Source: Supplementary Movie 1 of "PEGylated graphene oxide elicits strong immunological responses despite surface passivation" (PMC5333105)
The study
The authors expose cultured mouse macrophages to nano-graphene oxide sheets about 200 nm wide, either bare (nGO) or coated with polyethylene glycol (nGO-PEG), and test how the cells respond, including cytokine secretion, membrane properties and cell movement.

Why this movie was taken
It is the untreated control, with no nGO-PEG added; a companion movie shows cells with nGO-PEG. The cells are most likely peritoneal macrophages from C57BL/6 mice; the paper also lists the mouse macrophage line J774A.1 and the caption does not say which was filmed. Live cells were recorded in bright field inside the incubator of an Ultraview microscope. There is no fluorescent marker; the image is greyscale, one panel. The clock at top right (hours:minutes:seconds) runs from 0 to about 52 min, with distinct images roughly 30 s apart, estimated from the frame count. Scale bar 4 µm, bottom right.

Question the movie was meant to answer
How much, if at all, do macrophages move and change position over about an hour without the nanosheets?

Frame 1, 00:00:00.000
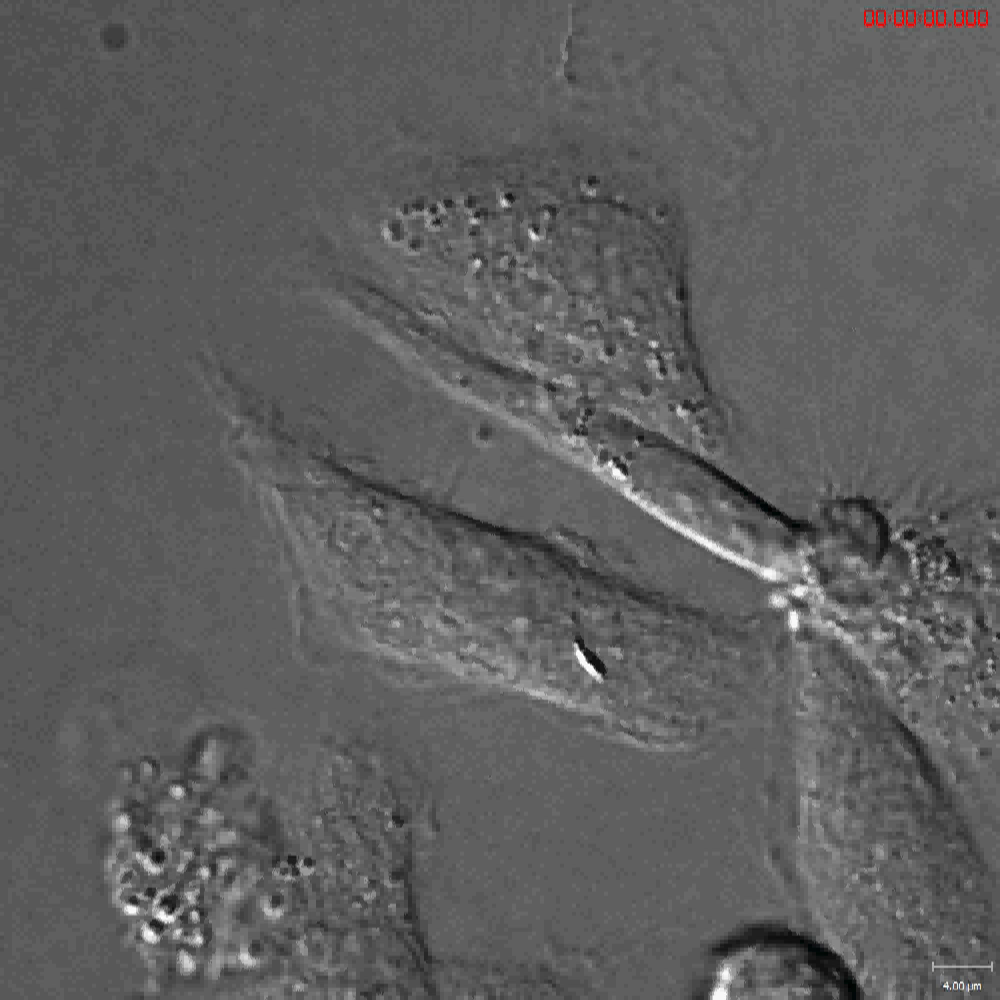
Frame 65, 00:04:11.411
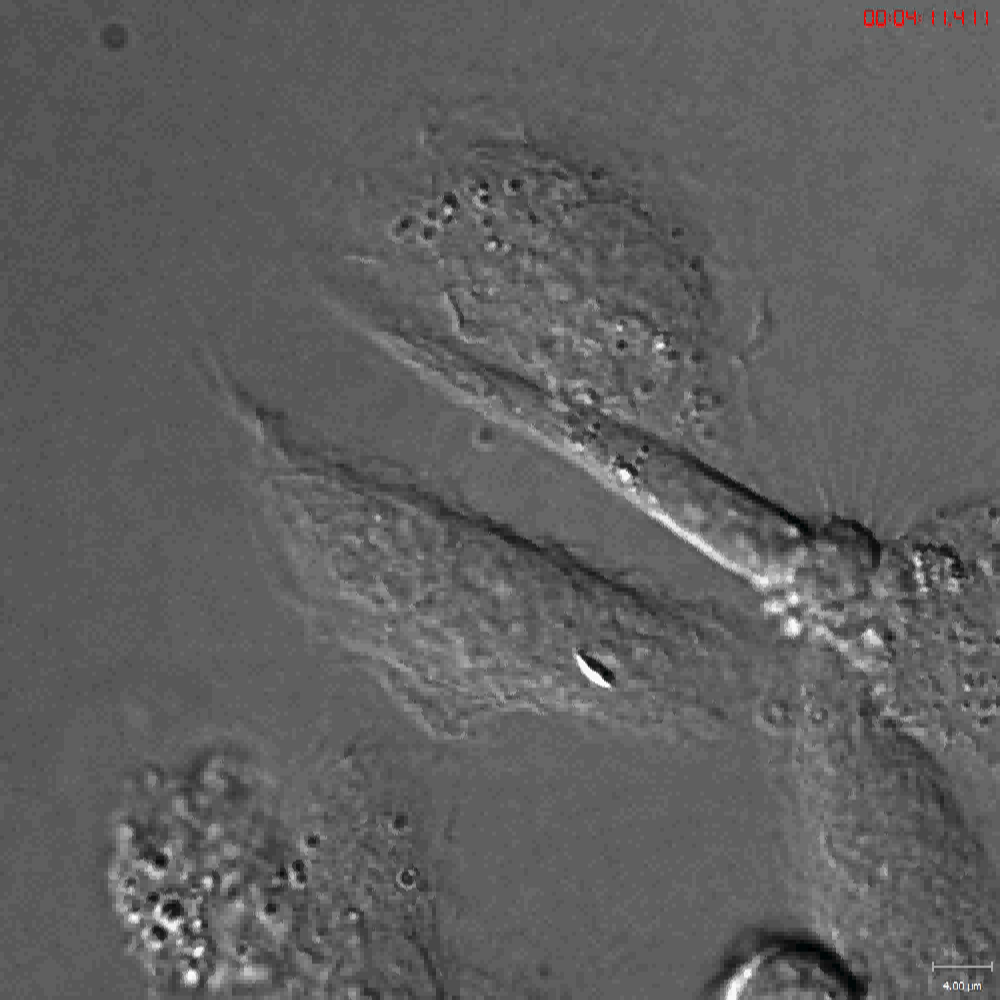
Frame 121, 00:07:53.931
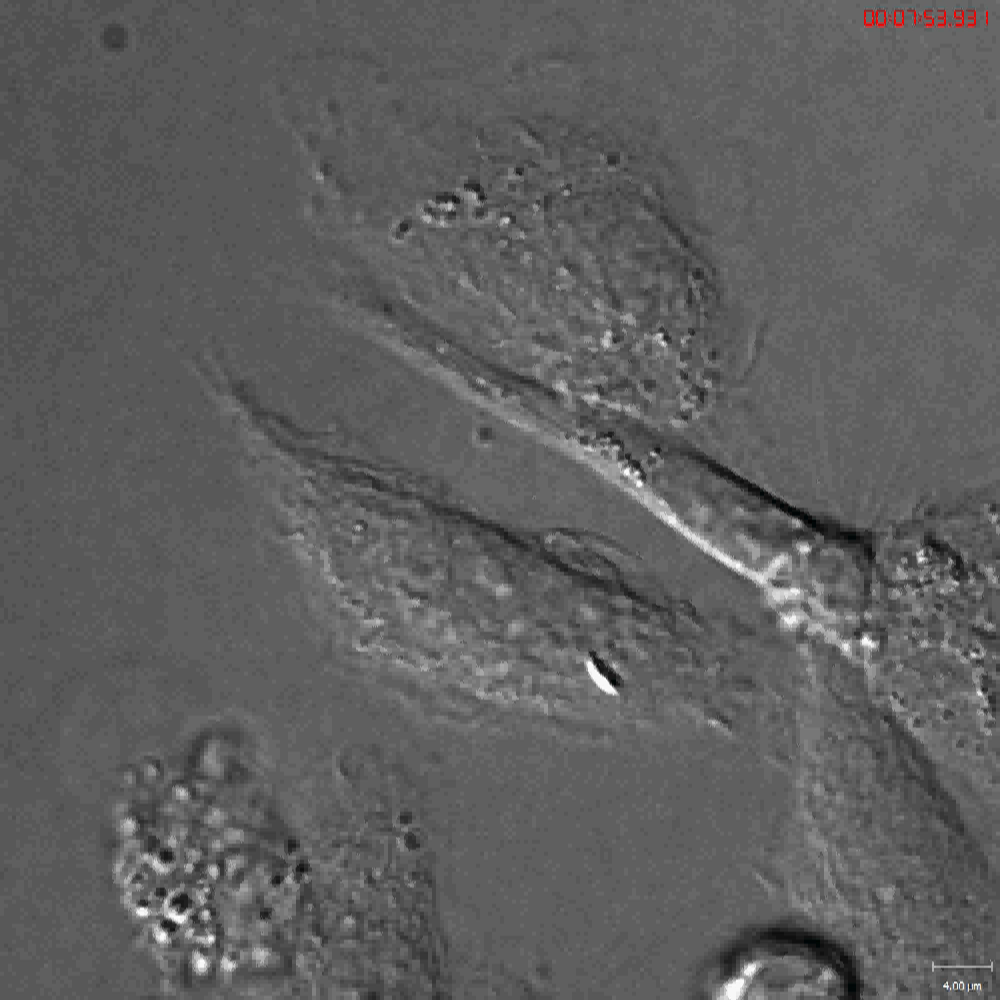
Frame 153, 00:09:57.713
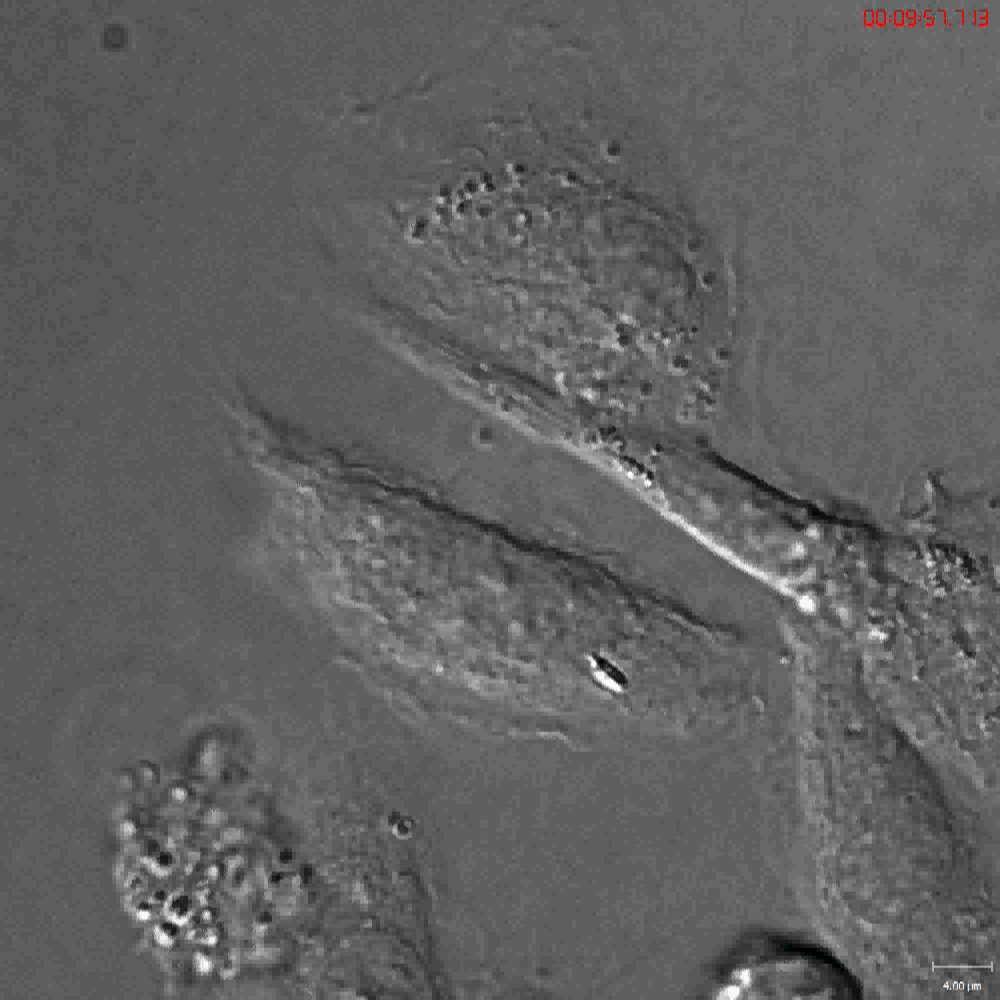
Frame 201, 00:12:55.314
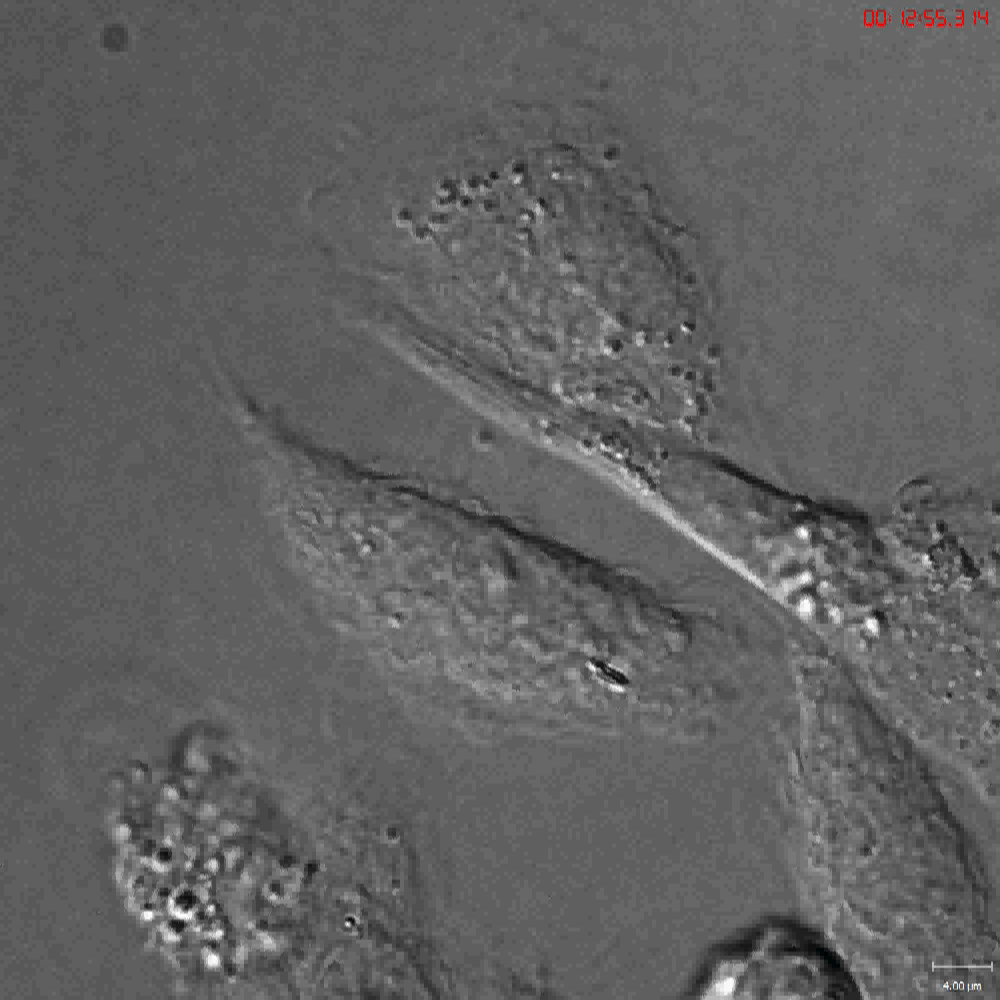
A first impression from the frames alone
The narrow body's contents move about 6 µm toward the crowded contact, so this cell may really be translocating. Seen: the compact granule cluster lies progressively closer to the contact at 0, 13, 24, 32 and 52 min, with no clear reversal between sampled frames. Net shift is roughly 6 µm by eye against the scale bar, most of it before about 32 min. A small spot on the bare substrate between the narrow and central cells stays put, which argues against stage drift. The ringed pocket in the same body also moves about 2-3 µm the same way between about 16 and 34 min. The notes treated this body as static and concluded that no cell clearly travels. Inference: the cell body, or a stream of its cytoplasm, moves along its own axis toward its neighbour and leaves a thinning tail. Retraction of a process into a larger cell, or motor-driven granule transport, could look the same.

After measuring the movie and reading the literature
Untreated macrophage empties its narrow tail
In one untreated mouse macrophage filmed for 52 minutes, granules in a narrow extension moved about 6.5-9 micrometres toward the neighbouring cell mass while contents further forward moved about 3 or less and the extension faded in place, which looks more like a cell emptying its rear than a whole cell travelling.

What cannot be tested comes first. There is no nuclear or membrane marker, the presumed front is off-frame, and there is only one control movie. Whether this cell travels as a whole therefore cannot be settled, and everything below concerns 1 of 1 narrow body.

The movement itself is real. Followed through all 104 distinct images, forward and backward, the lower granule cluster moves 6.5-7.4 µm and an upper group 9.2 µm toward the contact, by the movie's scale bar. Most happens between about 13 and 32 min at roughly 0.25 µm/min; backslides stay below 0.5 µm. A spot on bare substrate moves at most 0.42 µm, so drift is excluded. The ringed pocket moves about 2.3 µm between 16 and 34 min.

The contents do not move as one block. Granules at the right end advance about 3 µm and the gap between groups shrinks from 22 to 18 µm. An inclusion in a stationary neighbour wanders up to about 2.5 µm, so 3 µm is weak evidence of travel. Surface texture in the right-hand mass shows no forward motion, though matches there are poor.

Meanwhile the narrow process fades: its bright rim loses about 60% of its contrast in the distal and middle parts and about a third nearer the body. The substrate spot stays steady and the neighbouring cell's rim loses under 20%, so focus is not the main cause. By eye the tail tip stays where it was.

I read this as a process being emptied into a wider cell body (about 60%). Motor-driven granule transport is the main rival (about 17%): body texture moved at 0.12-0.18 µm/min, slower than the granules, although that measure is dominated by a straight rim. Whole-cell translocation is about 12%. Contraction, flow and cell identity are inferred. A similar event is visible by eye in one nGO-PEG cell, without a reliable number.

The paper says untreated cells stayed at their original locations, yet Fig. 2e plots short non-zero control tracks and Supplementary Fig. 6 a mean of roughly 4 µm. The authors state at least three runs per group. This cell does not overturn their comparison.

One caution: Supplementary Fig. 5 shows the same full field with a bar implying about 41 µm width, against about 66 µm from the movie's bar. With it, the cluster moved about 4-5.7 µm.

Nearest known is PMC4305281, spontaneous movement with retracting rear edges in peritoneal macrophages. Ordinary behaviour, well measured, low novelty.

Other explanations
1. Whole-cell translocation (about 0.12). For: cluster, pocket and right-end granules all go rightward. Against: not a rigid shift; right-end shift of about 3 µm is near the wander of an inclusion in a stationary cell; right-mass texture shows no forward motion, though matches are poor.
2. Motor-driven granule transport in a static process (about 0.17, raised after). For: granules faster than body texture; upper group went about 2 µm further than the lower. Against: cluster keeps its form (backward match at least 0.89); slow; the process fades and the pocket moves at the same time.
3. Overlap with or pulling by the fan cell (about 0.08). For: upper granules begin at the fan base and the boundary is unclear; the rim also moved sideways toward the fan. Against: lower cluster sits against the narrow body's own bright rim.
4. Drift or focus (about 0.02). Against: spot at most 0.42 µm, spot contrast steady.
Scale caution: Supplementary Fig. 5 shows this same full field with a 10 µm bar implying about 41 µm width (bar 202 of 838 px); the movie bar implies about 66 µm. With the figure's bar the cluster moved about 4-5.7 µm. Which is right is unknown.

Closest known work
Nearest: PMC4305281 (opened, passages): wild-type mouse peritoneal macrophages by DIC every 30 s for 30 min move spontaneously with leading and retracting trailing edges. Same: cell type, imaging, rear behaviour. Differs: peptone-elicited, much longer reported paths; passages read show no granule tracking. Left as new: only a granule-level trace of one cell.
PMC4848558 (opened, passages): Rho in tail retraction of macrophages and monocytes; macrophages about 1 µm/min in chemotaxis. Differs: human monocytes, chemoattractant, inhibitors.
PMC4342038 (opened, passages): spontaneous migration of non-stimulated peritoneal macrophages. Differs: wound and colonisation assays.
PMC3179467 (opened, passages): unstimulated bone-marrow macrophage velocity. Differs: cell type, no tail analysis in passages read.
PMC7949024 (abstract only): Rho-dependent rear retraction toward the cell body.

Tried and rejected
First tracking run had misplaced spot and dust templates and gave false drift; redone. Fan granule row track failed (minimum match 0.24). Contrast along a fixed line replaced by a rim-following measure with controls. Movie 2 granule tracking unreliable. My first wording, 'tail retraction', is narrowed: the tip was not seen to retract. Search for later graphene oxide work on control trajectories found nothing closer.

